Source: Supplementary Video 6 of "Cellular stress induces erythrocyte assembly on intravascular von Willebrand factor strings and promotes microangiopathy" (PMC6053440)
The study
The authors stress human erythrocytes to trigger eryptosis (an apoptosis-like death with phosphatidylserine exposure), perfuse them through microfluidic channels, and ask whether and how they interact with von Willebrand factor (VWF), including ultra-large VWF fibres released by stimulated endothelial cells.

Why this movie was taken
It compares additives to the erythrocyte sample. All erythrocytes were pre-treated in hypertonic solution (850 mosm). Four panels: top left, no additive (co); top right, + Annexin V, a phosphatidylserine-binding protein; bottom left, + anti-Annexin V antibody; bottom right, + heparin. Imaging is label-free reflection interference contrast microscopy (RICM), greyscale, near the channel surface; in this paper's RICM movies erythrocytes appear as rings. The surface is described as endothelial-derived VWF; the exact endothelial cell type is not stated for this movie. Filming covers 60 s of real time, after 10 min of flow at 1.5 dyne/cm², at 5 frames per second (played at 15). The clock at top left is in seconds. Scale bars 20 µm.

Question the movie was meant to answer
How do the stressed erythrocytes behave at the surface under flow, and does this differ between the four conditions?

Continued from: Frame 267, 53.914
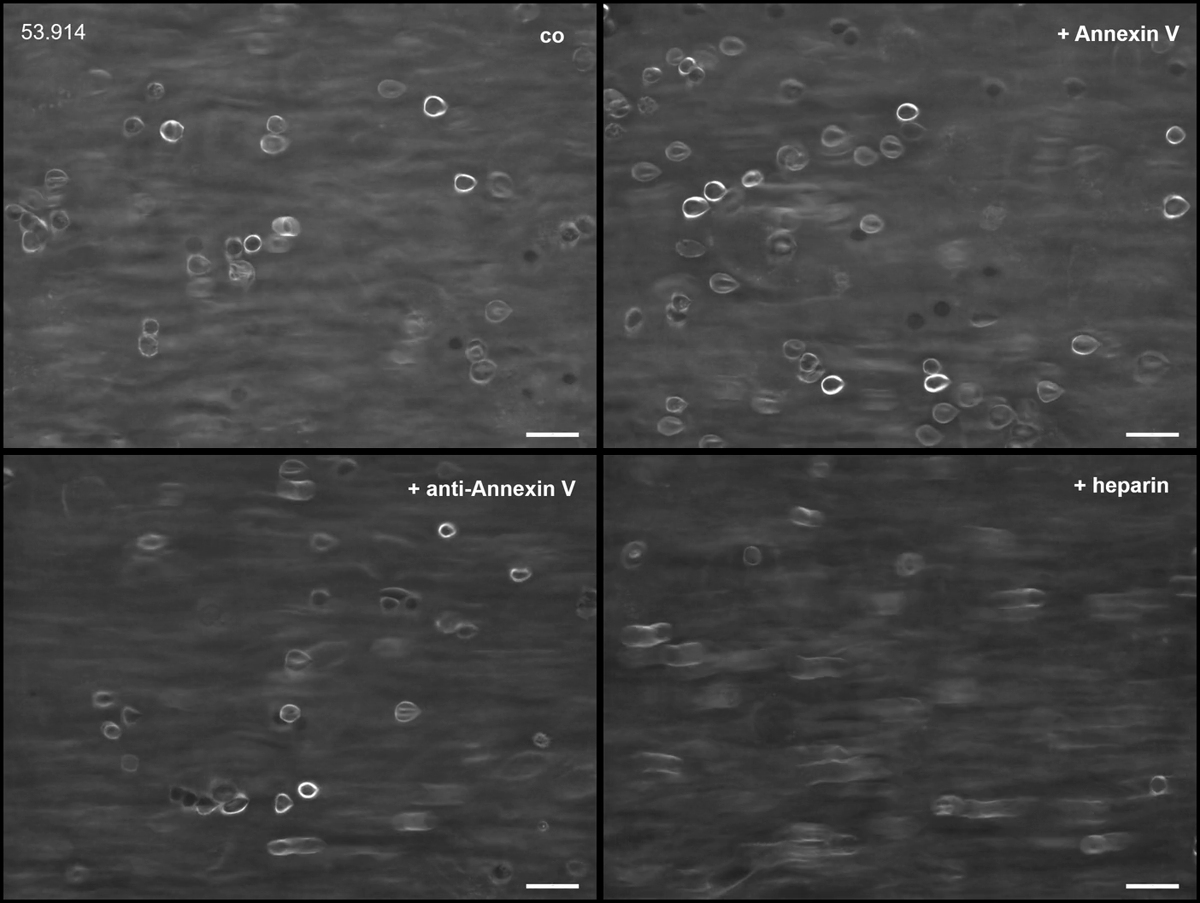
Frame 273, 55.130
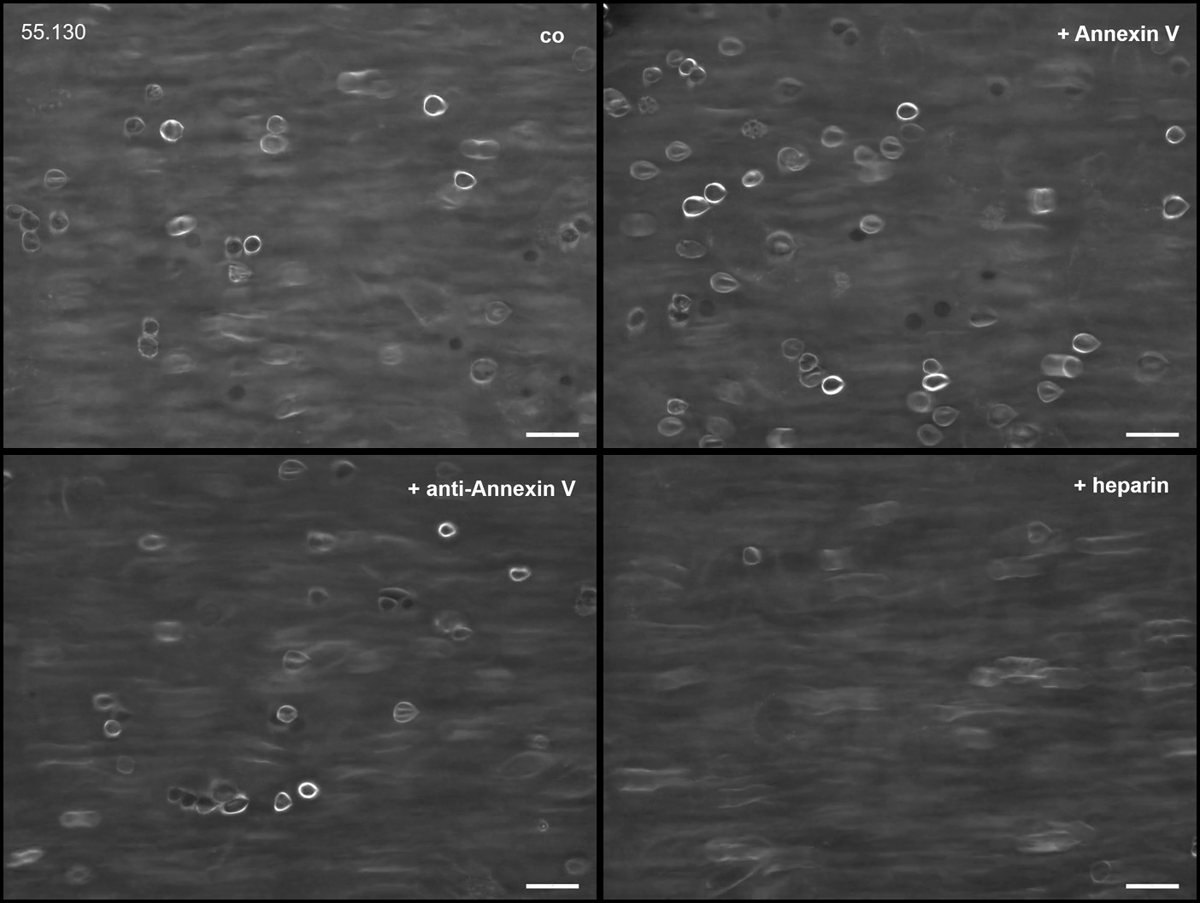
Braking near held cells usually remains reversible. The control erythrocyte I thought was accumulating bonds does not arrest: it rolls or slides past the central group at roughly 25–40 µm/s, covering about 40 µm in 1.2 s. Its bonds probably form and break at similar rates, holding it well below free-flow speed. Another control cell nestles against a bright held ring for about half a second, then leaves while the ring stays.

With Annexin V, one erythrocyte creeps at about 7 µm/s among held neighbours, then shifts roughly 8 µm in the last 0.2 s. Bonds therefore still slow it, and several probably failed together. Another passes a firmly held cell, going from about 40 to 60 µm/s.

With heparin, the new ring from last time has gone, and a passer crosses near the long-held ring at about 95–125 µm/s without stopping, as expected if few bonds form. Antibody's core persists.

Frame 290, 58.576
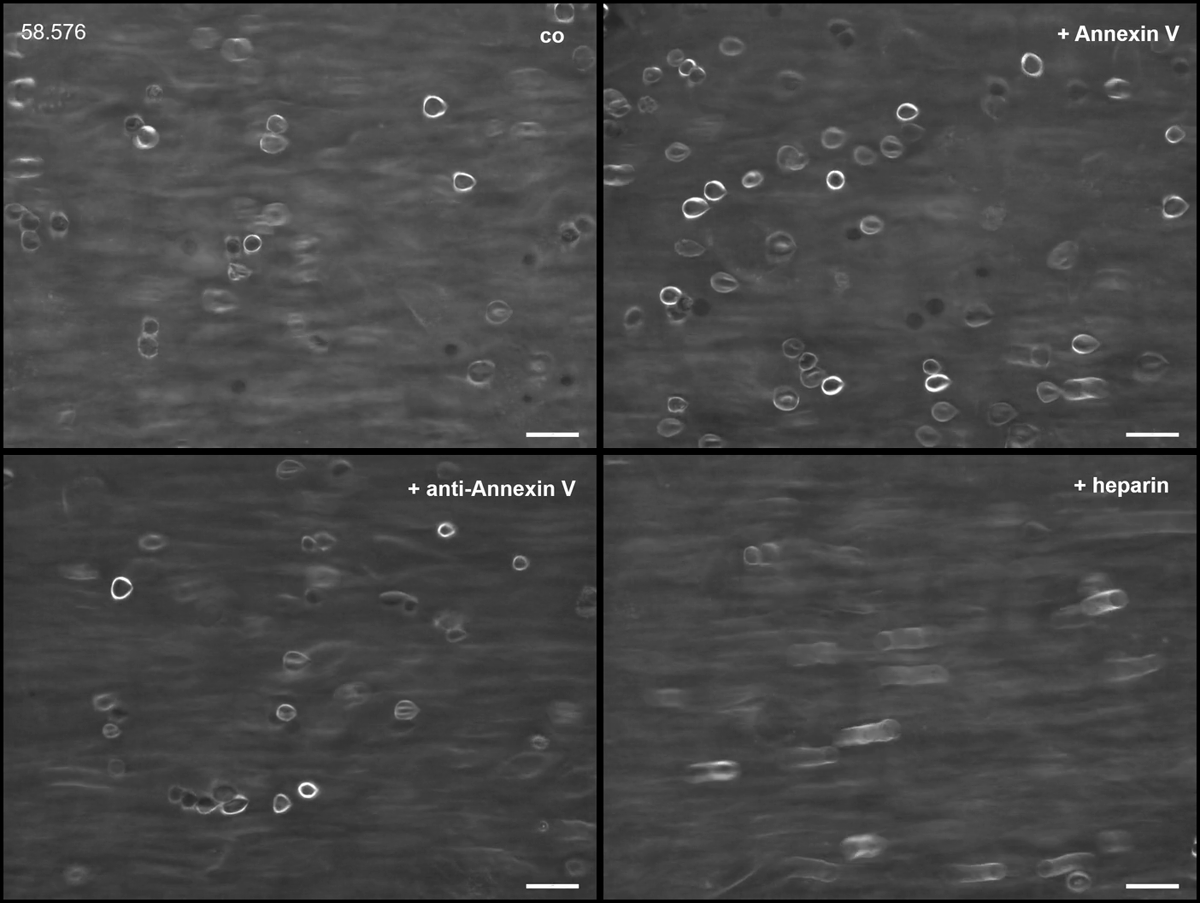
Rolling erythrocytes can brake to a stop and stay, so slow movement along this surface sometimes ends in firmer adhesion. With Annexin V, one cell leaves the vicinity of held cells at about 20–40 µm/s, slides close past another, then stops roughly 50 µm downstream and keeps its place for the last 1.2 s, probably after several bonds formed together. Phosphatidylserine masking, if complete, does not prevent this. With antibody, a cell arriving at about 45 µm/s likewise stops and holds for 1.2 s.

The control shows other outcomes. One cell apparently rolls for about 125 µm at 25–50 µm/s without stopping, while another, held until nearly 58 s, suddenly slides about 10 µm and lodges against a neighbour, probably as its old bonds fail.

With heparin, both recurrent spots are filled again: a ring holds at one from about 55.3 to 57.4 s, then is gone, and a teardrop at the other from about 55.9 s dims but is still there at the end. A third ring has been held elsewhere since 57.0 s. A sharply seen passer keeps about 75–80 µm/s without braking, so most cells still fail to bond, while the long-held ring persists.

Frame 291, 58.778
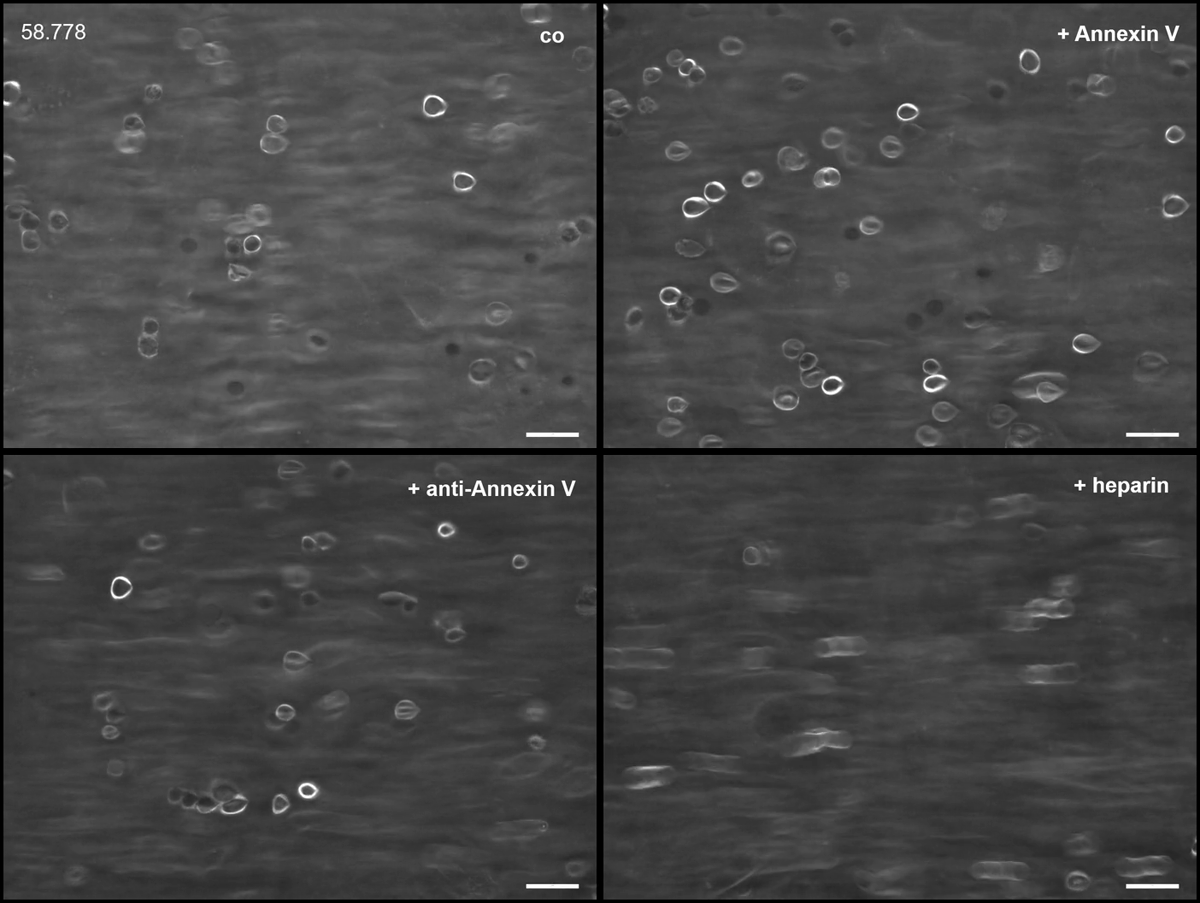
Heparin again separates passing from sticking, although one erythrocyte is caught briefly. In that panel most passers cover about 19–31 µm in 0.2 s (95–155 µm/s), while several control and antibody cells move only about 6–9 µm (30–45 µm/s), as expected if those cells form brief bonds and heparin-treated ones rarely do. Some heparin streaks are tilted or kinked, however, so unsteady flow still complicates the speed comparison. One heparin cell had a smear on its upstream side and now keeps its place as a ring, probably just braked; whether it lasts is unknown. The long-held ring stays, as does the ring caught at 57.0 s.

With Annexin V, a passer overruns a held teardrop at roughly 85 µm/s and leaves it in place, so it probably travels too high to load the tethers. Below the oblique row of held cells, a bright newcomer that was smeared and moving at about 75 µm/s less than a second ago now advances only about 3–4 µm, its double outline showing movement within the exposure. It is probably being braked as bonds accumulate. In the control, a bright cell slides about 6 µm past its held neighbour and dims, perhaps as contact loosens. The firm cores persist.

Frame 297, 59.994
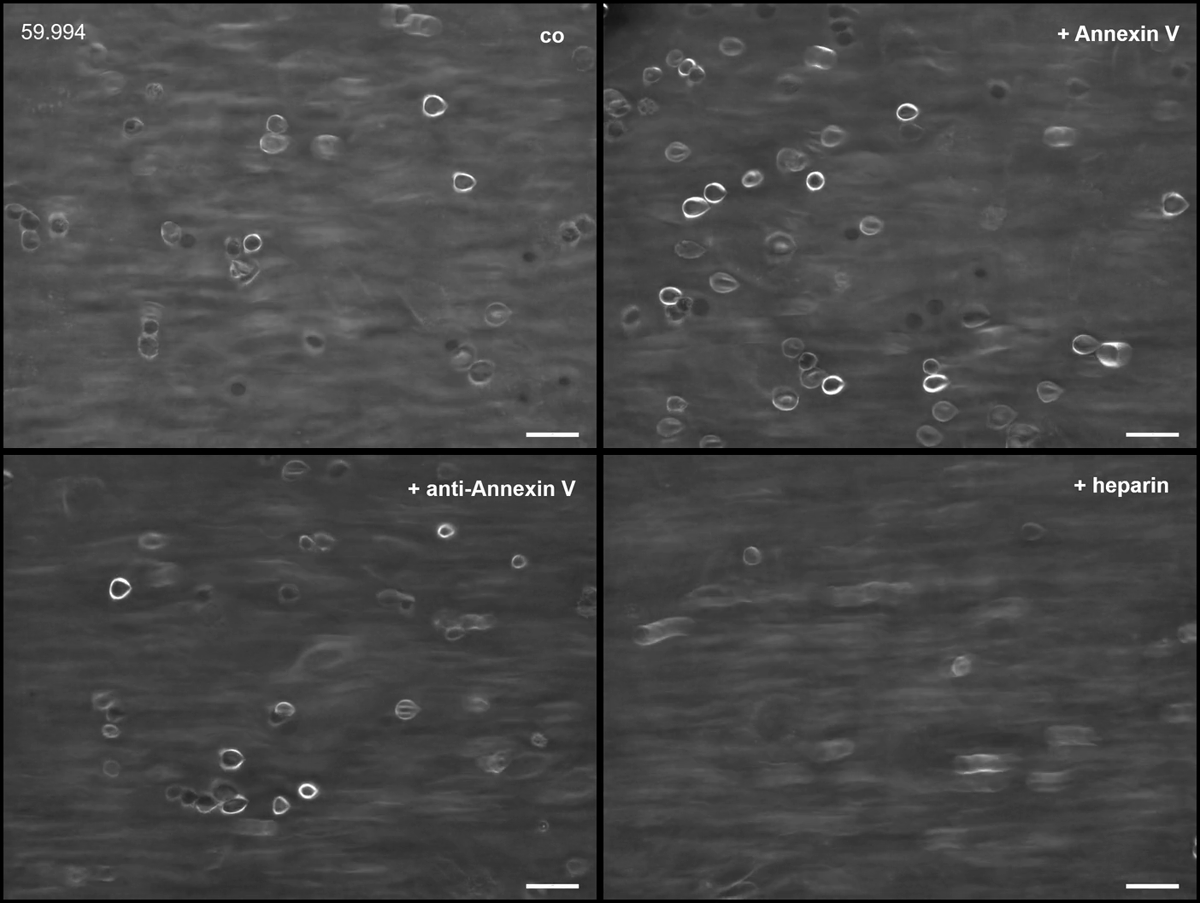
By the end of the minute the system still shows its main contrast: erythrocytes hold firmly in three conditions, while heparin mostly permits only brief bonds. With heparin, one cell travels at roughly 140 µm/s, brakes to about 30 µm/s as a sharp ring, then leaves at about 120 µm/s. A neighbour keeps about 65 µm/s, so this was probably a tether forming and breaking within a few tenths of a second, not a flow change. The recently braked ring is gone, and the ring held since 57.0 s was lost by 59.0 s. The long-held ring remains, and a faint teardrop still sits at a recurrent spot.

With Annexin V, the braking newcomer has stopped by about 59.0 s and holds as one sharp ring for the last second, so a complete passage from fast travel to arrest was captured. A passer slows against held cells, shifts sideways and is gone, so neighbours also obstruct. With antibody, a cell arrests beside the cluster by 58.98 s and stays. Heparin's effect best fits blocked VWF sites, though unsteady flow and unlabelled VWF leave that inferred. Annexin V still holds most cells, roughly 50 against about 30 in the control and 25 with antibody, which hints that it supports rather than blocks adhesion.

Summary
Erythrocytes stressed toward eryptosis adhere dynamically to a surface bearing endothelial-derived VWF. After ten minutes of flow, roughly 45–55 are held at any moment with Annexin V, 25–30 in the control and 20–30 with the antibody, while with heparin only one to five are held and most cells pass. A stable core resists drag for much of the minute, and other cells arrive, roll, pause or leave. Teardrop shapes and slow downstream creep suggest tethers at the upstream end. Weakening is often gradual: one control cell creeps about 9 µm in 39 s, faster toward the end, slides about 8 µm in under a second, then holds again to the end. Views 0.2 s apart after 50.7 s show that braking is usually reversible, although one Annexin V cell is followed from about 75 µm/s to arrest by 59.0 s. With heparin, one ring persists throughout; most other contacts last from fractions of a second to about 6 s, one for 8 s, and many recur at the same two spots. Bonds probably form and break continually, and firm arrest probably needs several at once.

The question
The movie answers the question partly. It clearly shows many erythrocytes held under flow in the control, Annexin V and antibody panels, but very few with heparin; the frames at 0, 31.8, 50.9 and 60.0 s all show this. Annexin V neither empties the surface nor prevents new arrests (18.6, 38.1 and 59.0 s), and its panel holds the most cells. Heparin hinders lasting adhesion more than approach, since cells still slow and pause. Blocked VWF sites are the likely reason, but VWF is unlabelled, there is one field per condition, and streaks tilt by up to 15° (53.5 s) in the heparin panel alone; two heparin losses (45.3 and 51.3 s) coincide with such tilts. No unstressed erythrocytes are shown here, so this movie cannot test dependence on stress; a companion movie of unstressed erythrocytes over endothelium shows few if any held.

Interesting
1. Held erythrocytes creep, slide and sometimes catch again. Tethers may extend and fail successively while new bonds form downstream. I am confident of the motion, less so of the mechanism. Fluorescent membrane and VWF, imaged faster across a range of shear, would separate membrane tethers, stretching VWF and rebinding.

2. Capture is patterned in space. With heparin, two spots about 85 µm apart each catch cell after cell and are each occupied for about a quarter of the minute, while most of the surface catches almost none; with Annexin V, about eight held cells form an oblique row roughly 100 µm long. Surviving VWF patches and a VWF fibre are my guess; endothelial edges could do the same. The positions are certain, the cause is not. Staining VWF after the recording, or cutting it with ADAMTS13, would test this.

3. Annexin V, expected to mask phosphatidylserine and reported to reduce stressed-erythrocyte adhesion to endothelium (PMC3577872), goes with the most held cells, and its antibody with fewer. Annexin V may bridge the lipid to VWF, or masking may be incomplete. The order is clear in these fields, but field variation could explain it. Replicate counts, Annexin V and calcium titration, labelled Annexin V on held cells, lactadherin as an independent blocker, and a direct Annexin V–VWF binding assay would help.

